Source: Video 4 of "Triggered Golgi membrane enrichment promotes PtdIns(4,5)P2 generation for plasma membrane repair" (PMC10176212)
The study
The authors puncture the epidermis of living young adult C. elegans with a microinjection needle and study membrane lipids during plasma membrane repair. The wounded cell is hyp7, a large epidermal syncytium (one cell with many nuclei).

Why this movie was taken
To look at one lipid, PtdIns(4,5)P2, at higher resolution than the confocal movies allow. The worms carry Pcol-19-PH::GFP (zjuSi175), with no other genetic change or drug mentioned: the PH domain of PLC-δ1 fused to GFP, expressed in the epidermis, which binds and so reports PtdIns(4,5)P2 (green). Single panel, one focal plane, structured illumination microscopy (HIS-SIM), worm immobilised with levamisole. One frame every 30 s for 48 min; the printed clock runs from 02:00:00 to 02:48:00, read as h:min:s. It is probably time after wounding, but this is not stated. Played at 10 frames per second. Scale bar 10 µm. The wound position is not marked in the frames seen.

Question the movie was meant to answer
After a needle wound, where is the PH::GFP signal, what shapes does it form, and do its position, shape or brightness change over time?

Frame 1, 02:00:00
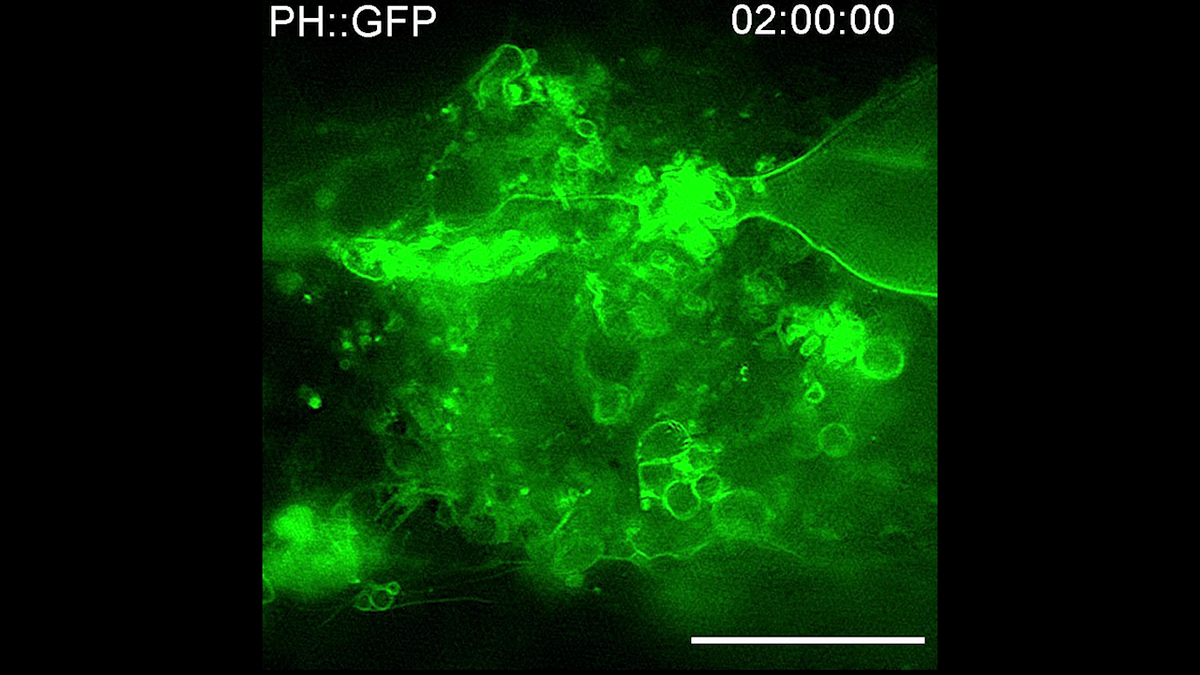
The cell is hyp7, the syncytial epidermis that lies beneath the cuticle and shares one cytoplasm among many nuclei. PtdIns(4,5)P2 normally sits mainly in the cytoplasmic leaflet of plasma membrane, where it anchors actin regulators and the exocytic and endocytic machinery. In other wounded cells, calcium entering through a tear drives actin assembly and membrane delivery or removal, all processes this lipid can influence. The PH domain binds its headgroup from the cytosol, so the experiment asks where PtdIns(4,5)P2-bearing membrane lies after puncture and whether it is remodelled.

Hyp7 is probably two hours into repair, since the study's other wounding movies start their clocks at 5 min. PH::GFP is concentrated in two large masses and a smaller one, whose streaked, looped texture suggests folded or stacked membrane. In the study's unwounded movie hyp7 carries only scattered spots, and in a two-marker wound movie a general membrane marker brightens alongside PH::GFP; so the masses are probably wound-induced, and extra membrane explains at least part of their brightness. Around them lie rings up to about 2.4 µm across, some clustered with shared walls, probably vacuoles or infoldings cut in section, plus tubule-like strands. The evenly lit wedge between two smooth lines diverging from one mass resembles the seam, which in the unwounded worm is an even band with sharp borders. Diffuse signal elsewhere is probably unbound cytosolic probe and out-of-focus membrane. The tear itself is not marked.

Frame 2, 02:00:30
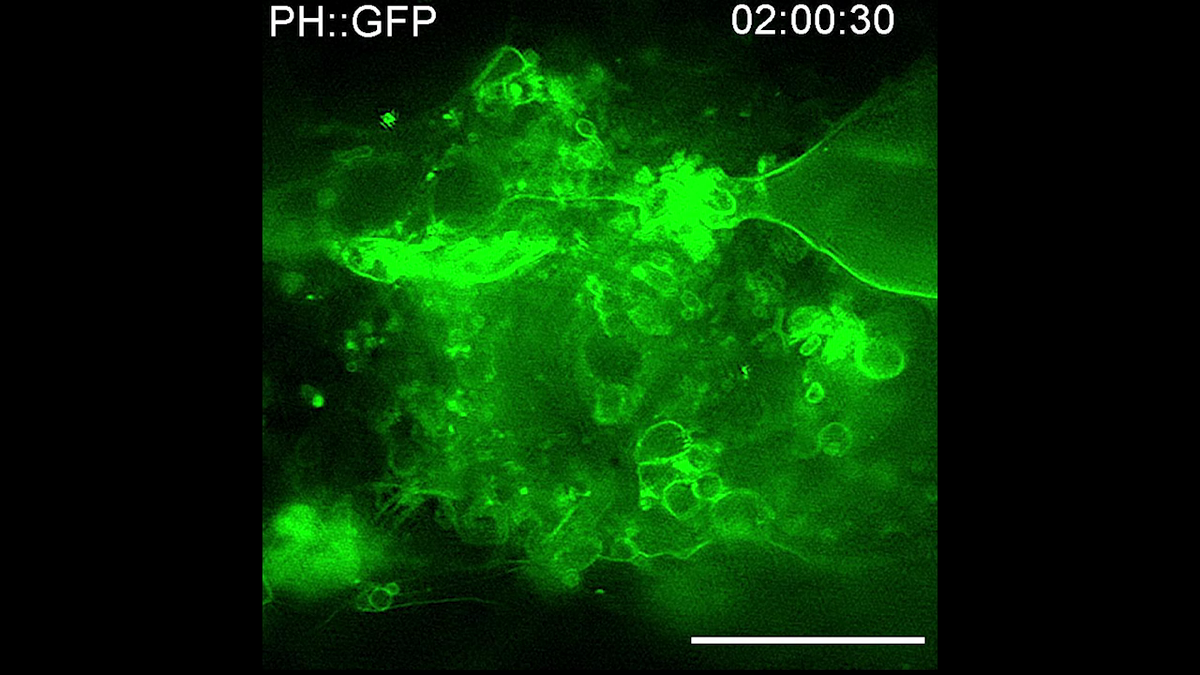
The membrane system of hyp7 shows two speeds: the large PtdIns(4,5)P2-rich masses and long border-like lines hold their places, while finer membranes rearrange within 30 s. That argues against whole-worm movement as the main cause, although small focus shifts remain possible.

Near the upper edge of the disturbed region, an open, curled membrane loop has become narrower and straighter. A nearby ring now has a thin tail, suggesting a vacuole joined to a tubule, or a tubule that has just entered the focal plane. The streaks inside the elongated mass have also shifted while its outline persists, as expected if its packed membranes remain mobile. Cytoskeletal pulling or cytoplasmic flow could drive these changes. The large shared-wall rings barely change, so they are probably relatively stable compartments.

A new bright spot away from the masses has striped edges, probably because a particle moved during the SIM exposures, so its shape is unreliable. No fusion or fission can be claimed yet.

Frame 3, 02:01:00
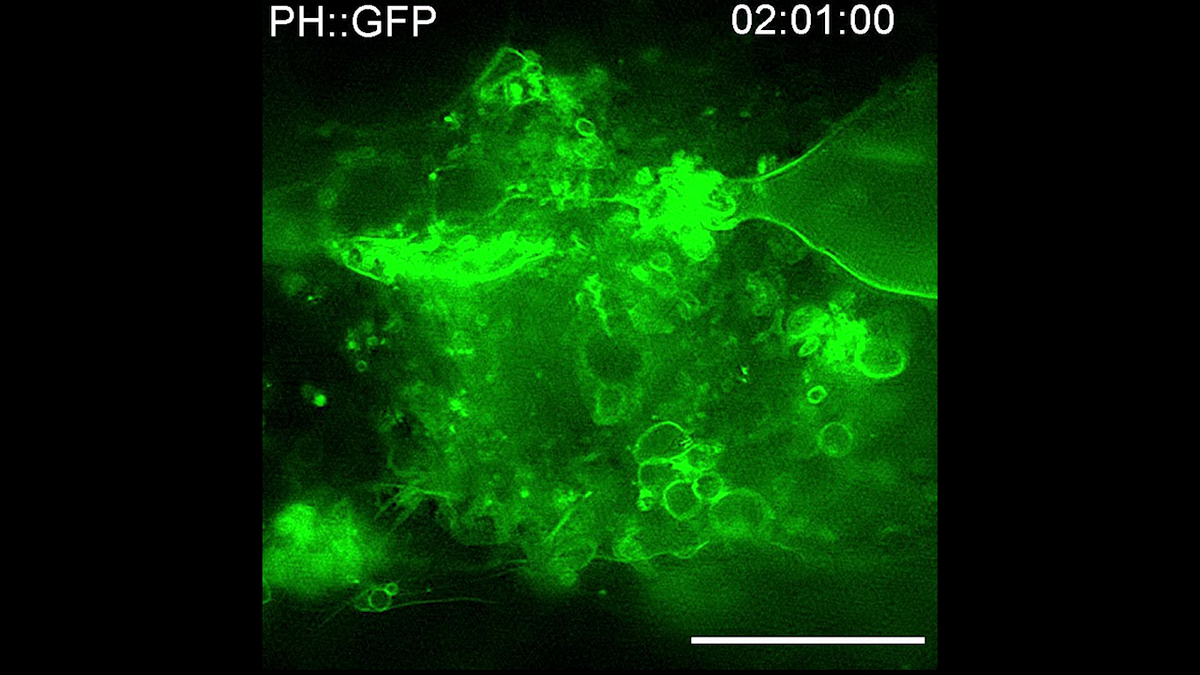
The fine PtdIns(4,5)P2-bearing membranes of hyp7 keep changing shape within 30 s, while the large masses, the long borders and the shared-wall rings hold. The membrane line between the two largest masses stays continuous with the star-shaped one, but its middle is now less smooth and carries short side projections and puncta. These could be small tubules or vesicles touching it, or membrane folding out of it.

Below the star-shaped mass, a small closed ring with a short tail lies where an elongated loop was. The loop may have rounded up as tension fell, or a different slice of a tubule-linked vacuole may now be in focus. A curled piece also stands out beside the zigzag strand. The tail on the upper ring has become fainter, which weakens the case for a stable vacuole–tubule connection.

The isolated bright spot is gone, which fits a moving particle. No net gain or loss of PtdIns(4,5)P2 is evident, so this looks like local remodelling.

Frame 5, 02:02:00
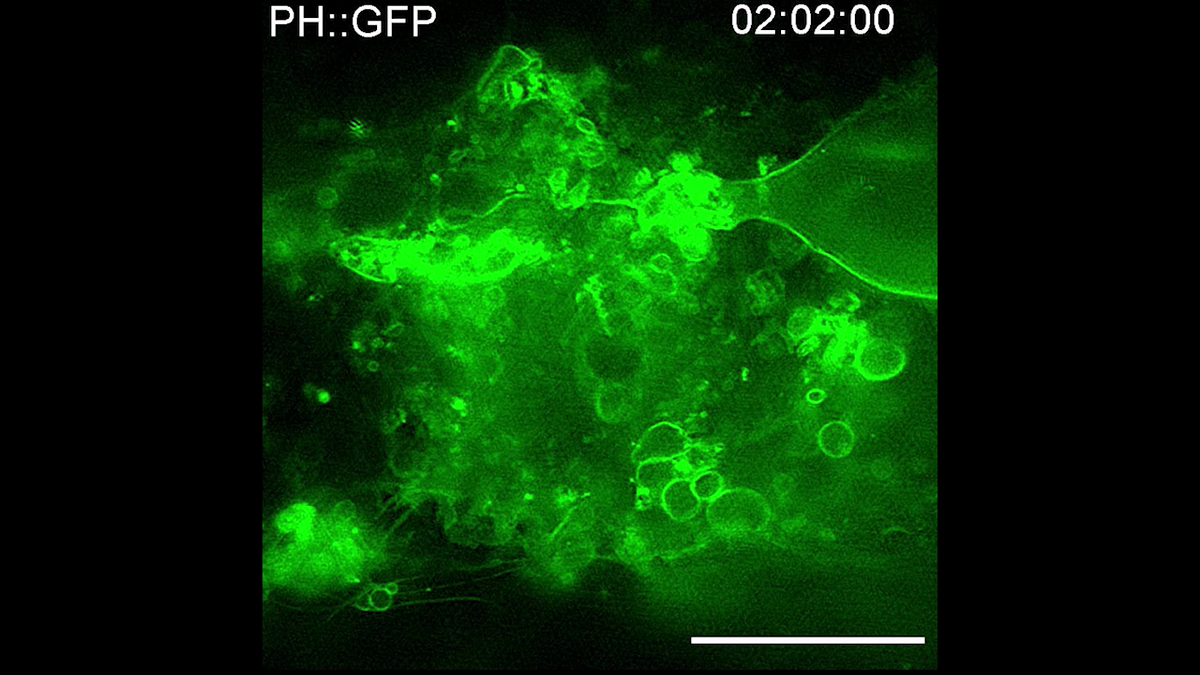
Part of the membrane joining the two largest masses in hyp7 has reorganised. The line was still continuous at 02:01:30, but now its middle is missing and two folded, bright-walled loops lie in the gap, where the small projections were. The membrane may have buckled or swollen into these loops, but it may also have bent out of the focal plane, so a break is not shown. Its far end can now be traced down to the elongated mass.

A slight focal shift probably accounts for much of the rest. Several separate rings sharpen together, including the largest in the shared-wall cluster, while the wavy membrane at the lower edge fades. That largest ring is a closed oval of about 2.6 by 2.1 µm. Its closed outline fits a vacuole, and its flattened shape suggests a wall not yet under much tension, though a deep infolding cut across would look the same. Below the elongated mass, a long loop appeared at 02:01:30 and now shows only as a faint rounder ring, so a tubule rounding up cannot be separated from one leaving focus.

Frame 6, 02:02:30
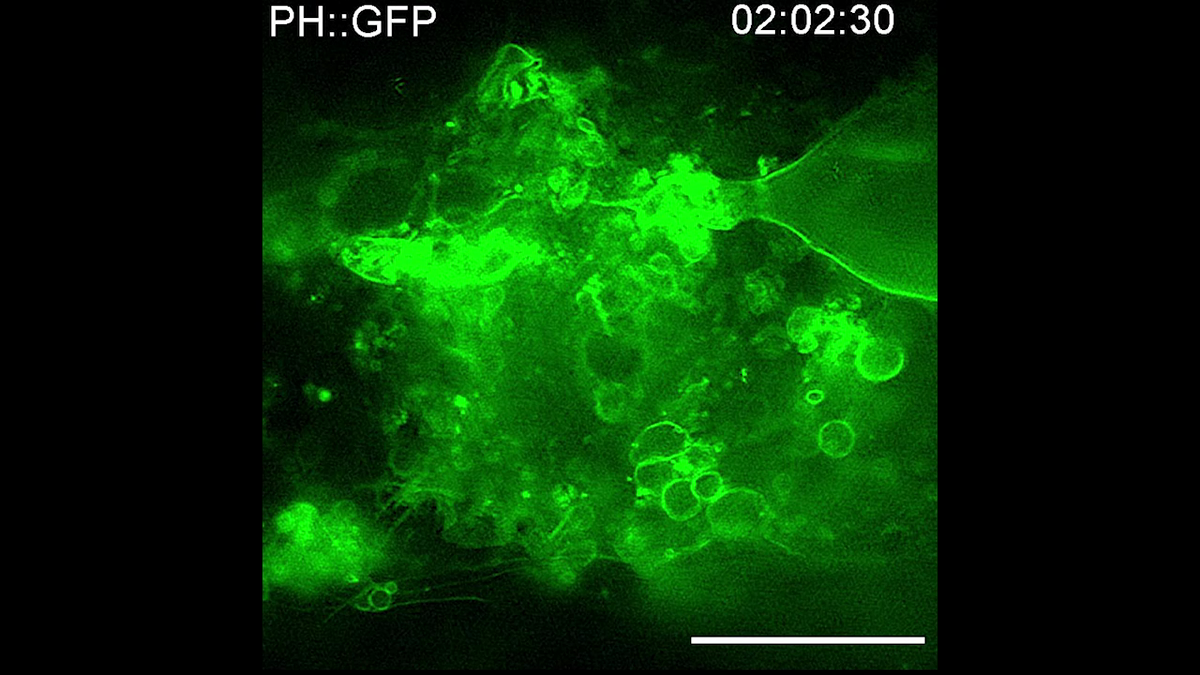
The folded membrane between the two largest masses of hyp7 is still reshaping. The two open folds seen 30 s ago are now rounder and look more like a touching cluster of small compartments, as expected if buckled membrane is curling toward closed vesicles, although no pinching-off is resolved. The line has not rejoined across the gap, and its stretch toward the elongated mass has faded, so its middle has stayed out of the plane or been remodelled.

Two faint strands now rise from the upper side of the elongated mass, one ending in a punctum that was already there. They could be membrane tubules or the edges of a thin fold, and may simply have come into focus, since small rings nearby fade at the same time.

The largest ring in the shared-wall cluster keeps the same oval outline, about 2.6 by 2.1 µm, with a wall that can be followed almost all the way round. It is fainter on its far side, where a separate wavy membrane runs below it. A persistent closed outline still fits a vacuole better than an open infolding, though one plane cannot exclude a fold. Its neighbours remain stable.

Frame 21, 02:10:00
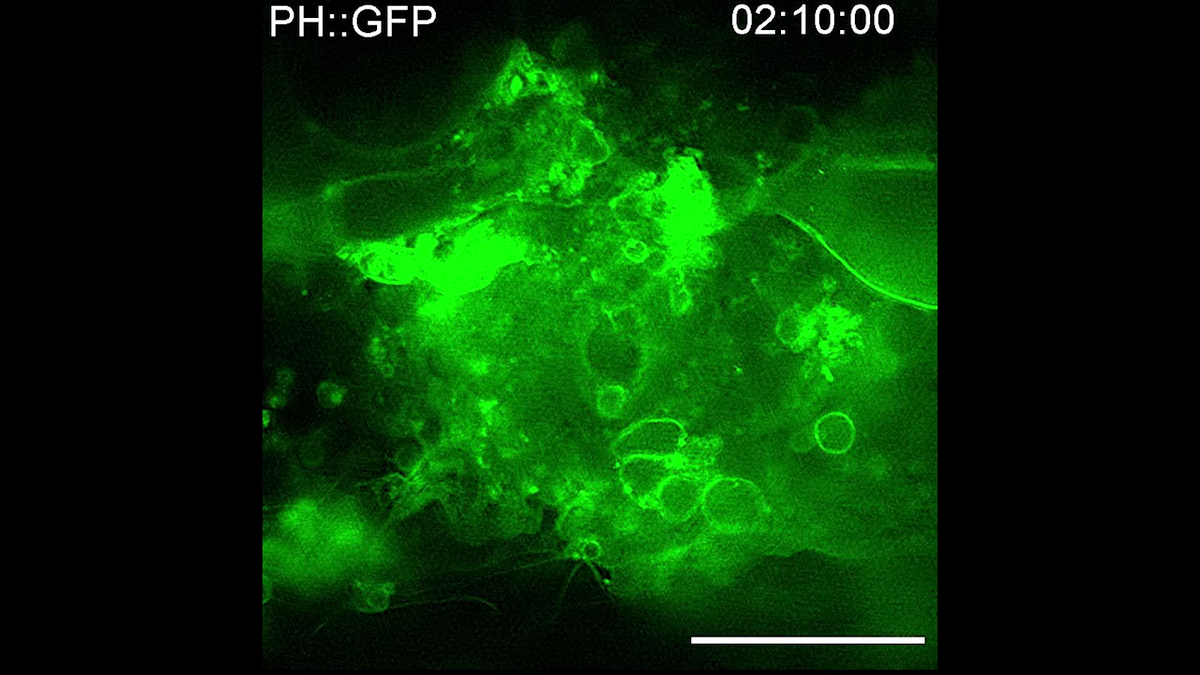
Over these seven and a half minutes, hyp7 keeps its membrane compartments while filling some and losing others. A solitary ring beside the smallest mass stays in place and widens steadily from about 1.4 to 1.6 µm with a sharp, round wall. The largest ring of the shared-wall cluster becomes less flattened, from about 2.6 by 2.1 to 2.6 by 2.3 µm. Slow fluid uptake or added membrane would do both; a vacuole rising through the plane could also widen in section.

The smallest cluster ring dims between about 02:06 and 02:08:30 and is gone by now, while its round neighbour looks slightly wider. Fusion could have merged the two, but a focus change could also hide it, and no merger is visible.

At the lower edge, a small ring now bears several thin strands and stays in place from at least 02:07:30. Membrane stretched between attachment points, or tubules meeting a vesicle, could produce this.

The star-shaped mass has become narrower and more solid, while the elongated mass is thicker with a brighter lower bulge, perhaps from membrane compaction. The smooth round body beside the smallest mass has flattened and blurred away, and the tiny ring there has shrunk and gone. One border has faded too, consistent with a small change of plane.

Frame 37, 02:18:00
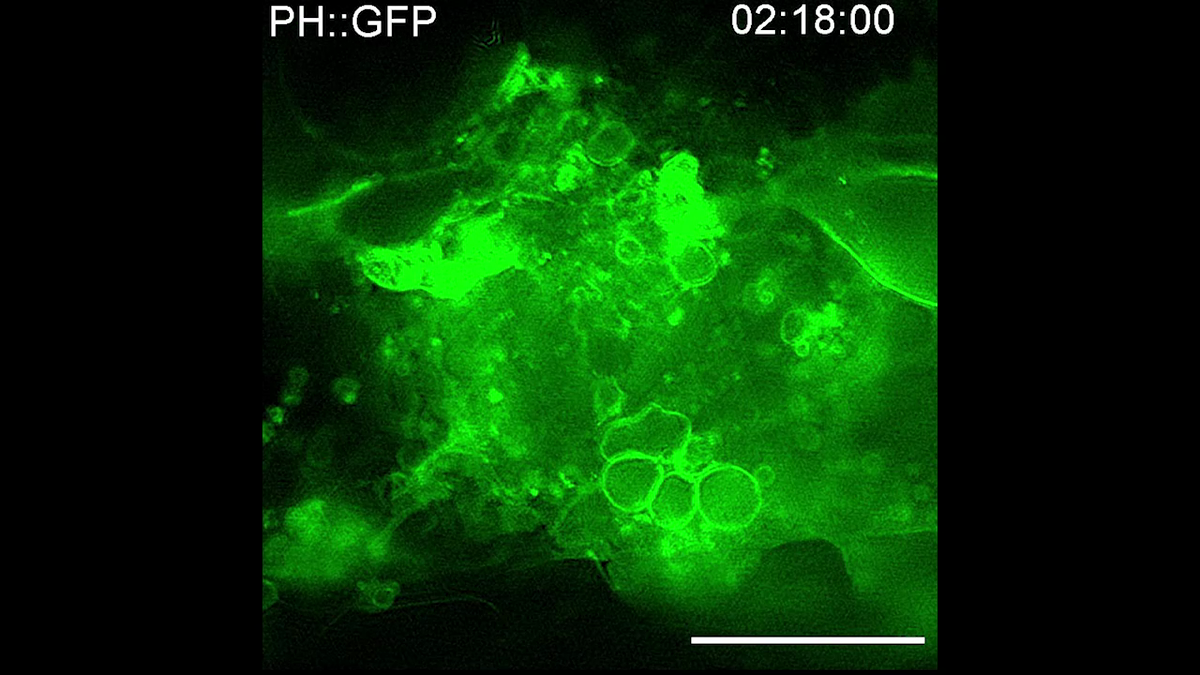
Hyp7's round compartments keep filling, and one that had been swelling disappears. In the shared-wall cluster, the irregular compartment beside the middle ring is now a smooth ring about 2.5 µm across, and the largest has rounded to about 2.8 by 2.6 µm. Flattened contacts suggest they press on one another, as expected of vacuoles under tension. The upper compartment is wider too, but its peaked roof looks slack.

The solitary ring reaches about 1.8 µm, then its wall dims evenly between 02:13:30 and 02:15:00 without shrinking. Nearby membranes stay equally sharp, so whole-field refocusing is unlikely. The vacuole may have moved out of plane, fused with another membrane, or lost PtdIns(4,5)P2 from its wall; PH::GFP cannot separate these.

The curled loop near the upper edge has been replaced by a closed ring. Another, nearly 2 µm wide, abuts the star-shaped mass; it rounds up between 02:16:00 and 02:16:30, in the same step as a central dark oval abruptly narrows and several small loops blur. A small focus shift probably contributes to all three. A smaller dark core of the oval persists. A tiny ring touches the largest vacuole, but budding and docking look alike here.

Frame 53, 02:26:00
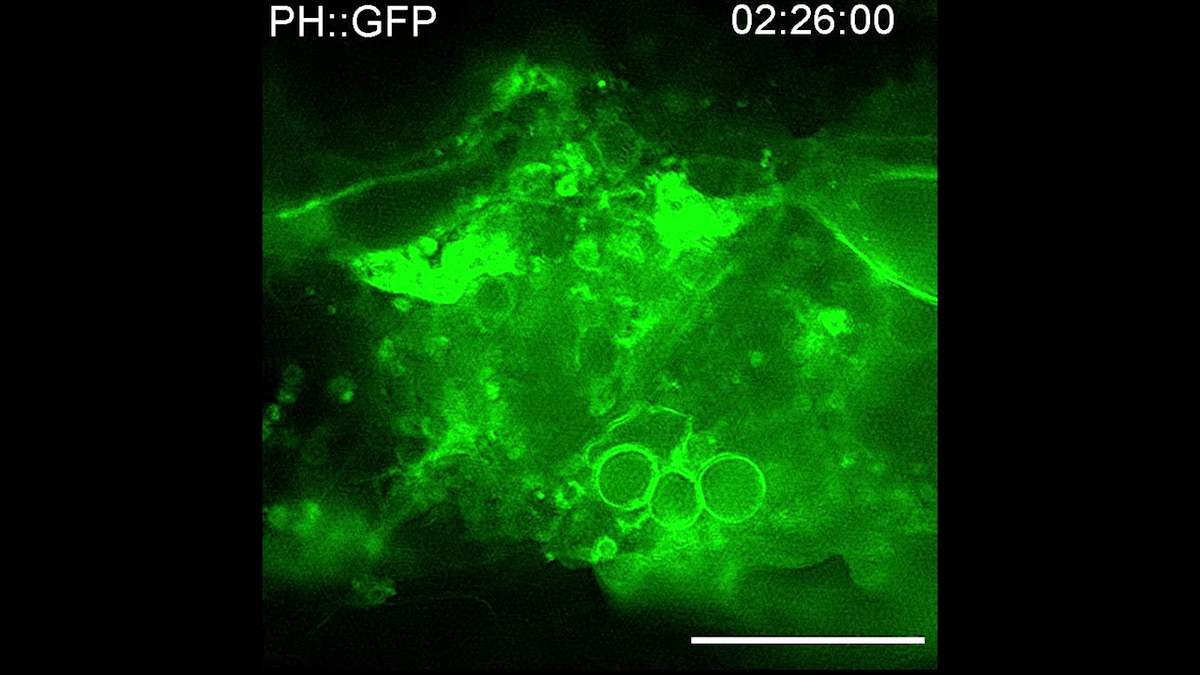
Tension now seems uneven across hyp7's membrane compartments. In the shared-wall cluster, three are near-circular, the largest about 2.8 µm across in both directions, as expected if fluid filling keeps their walls taut. The upper compartment has instead become angular, with a slanting, partly doubled roof draped around its round neighbour. It looks slack, so it may be an infolding or a vacuole losing volume. Its doubled wall probably means two membranes closely apposed.

The star-shaped mass has spread into a triangle, reaching about 1 µm farther toward the nearby border; this reach is already present by 02:22:00. Below it, the adjoining ring is now a faint arc with a straight strand, and fine parallel streaks fringe the mass. Pulling toward the border, perhaps by actin, which is unlabelled here, could draw the mass out this way, but the arm does not brighten after 02:24:30, and the streaks may come from movement during the SIM exposures.

The elongated mass now shows dark pockets, perhaps loosening membrane. The upper ring fades only after 02:25:00, probably by leaving focus; the tiny ring beside the largest vacuole was already absent by 02:20:00, its fate unknown.

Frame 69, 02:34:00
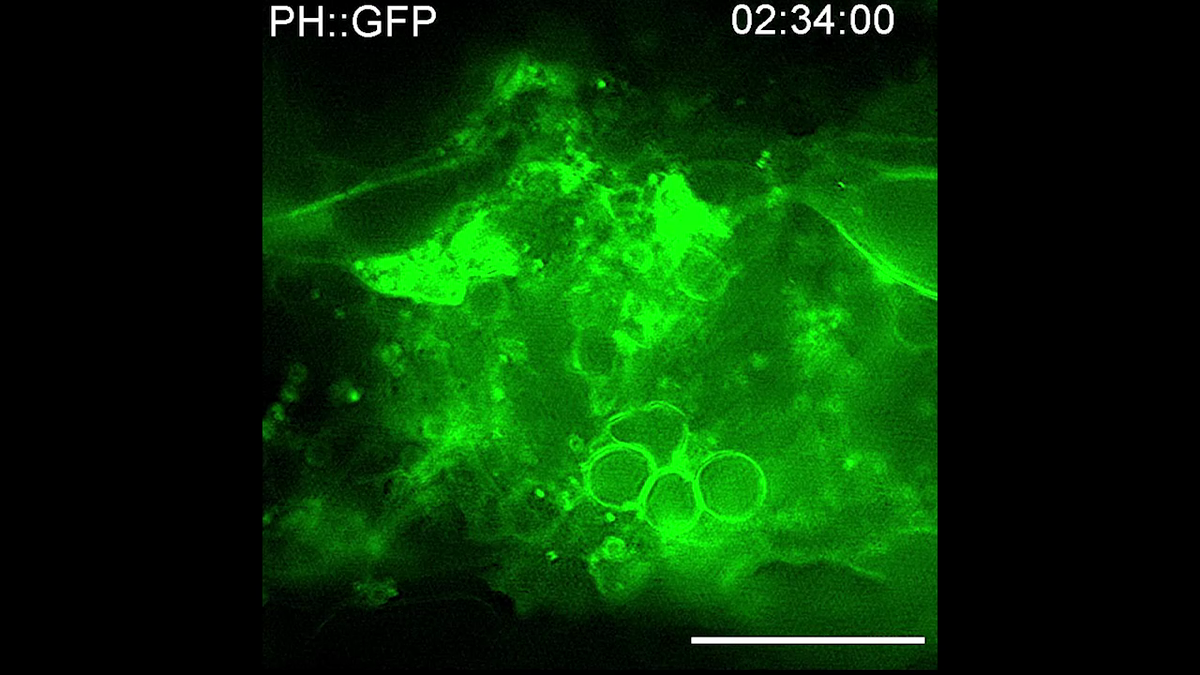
Hyp7 extends a thin PtdIns(4,5)P2-bearing sheet into dark space at its lower edge. A small tongue appears by 02:26:30 and advances about 1.5 µm by 02:28:30, roughly 0.7–0.8 µm per minute. It then broadens behind a ragged front, covering about 9 µm² more by now. The front moves step by step while a thin stationary line beside it stays in focus, so real spreading is more likely than refocusing. Actin-driven protrusion, membrane fed from folded stores, or pressure-driven flow could each do this; actin is unlabelled here.

The vacuole-like compartments meanwhile change little: the largest cluster ring is about 2.9 µm across, growing more slowly than before 02:18:00. By 02:31:30 the slack upper compartment has a smooth dome, its far end drawn to a point where it meets its round neighbour. It has probably regained some tension, though a different slice could look similar.

Below the star-shaped mass, the faint arc is a closed ring about 2 µm wide by 02:31:30, while the straight strand and streaks are gone, so any pull there was transient or the plane changed.

The smallest mass has lost its compact bright core and become a loose patch, as expected if packed membrane unfolds or PtdIns(4,5)P2 falls locally.

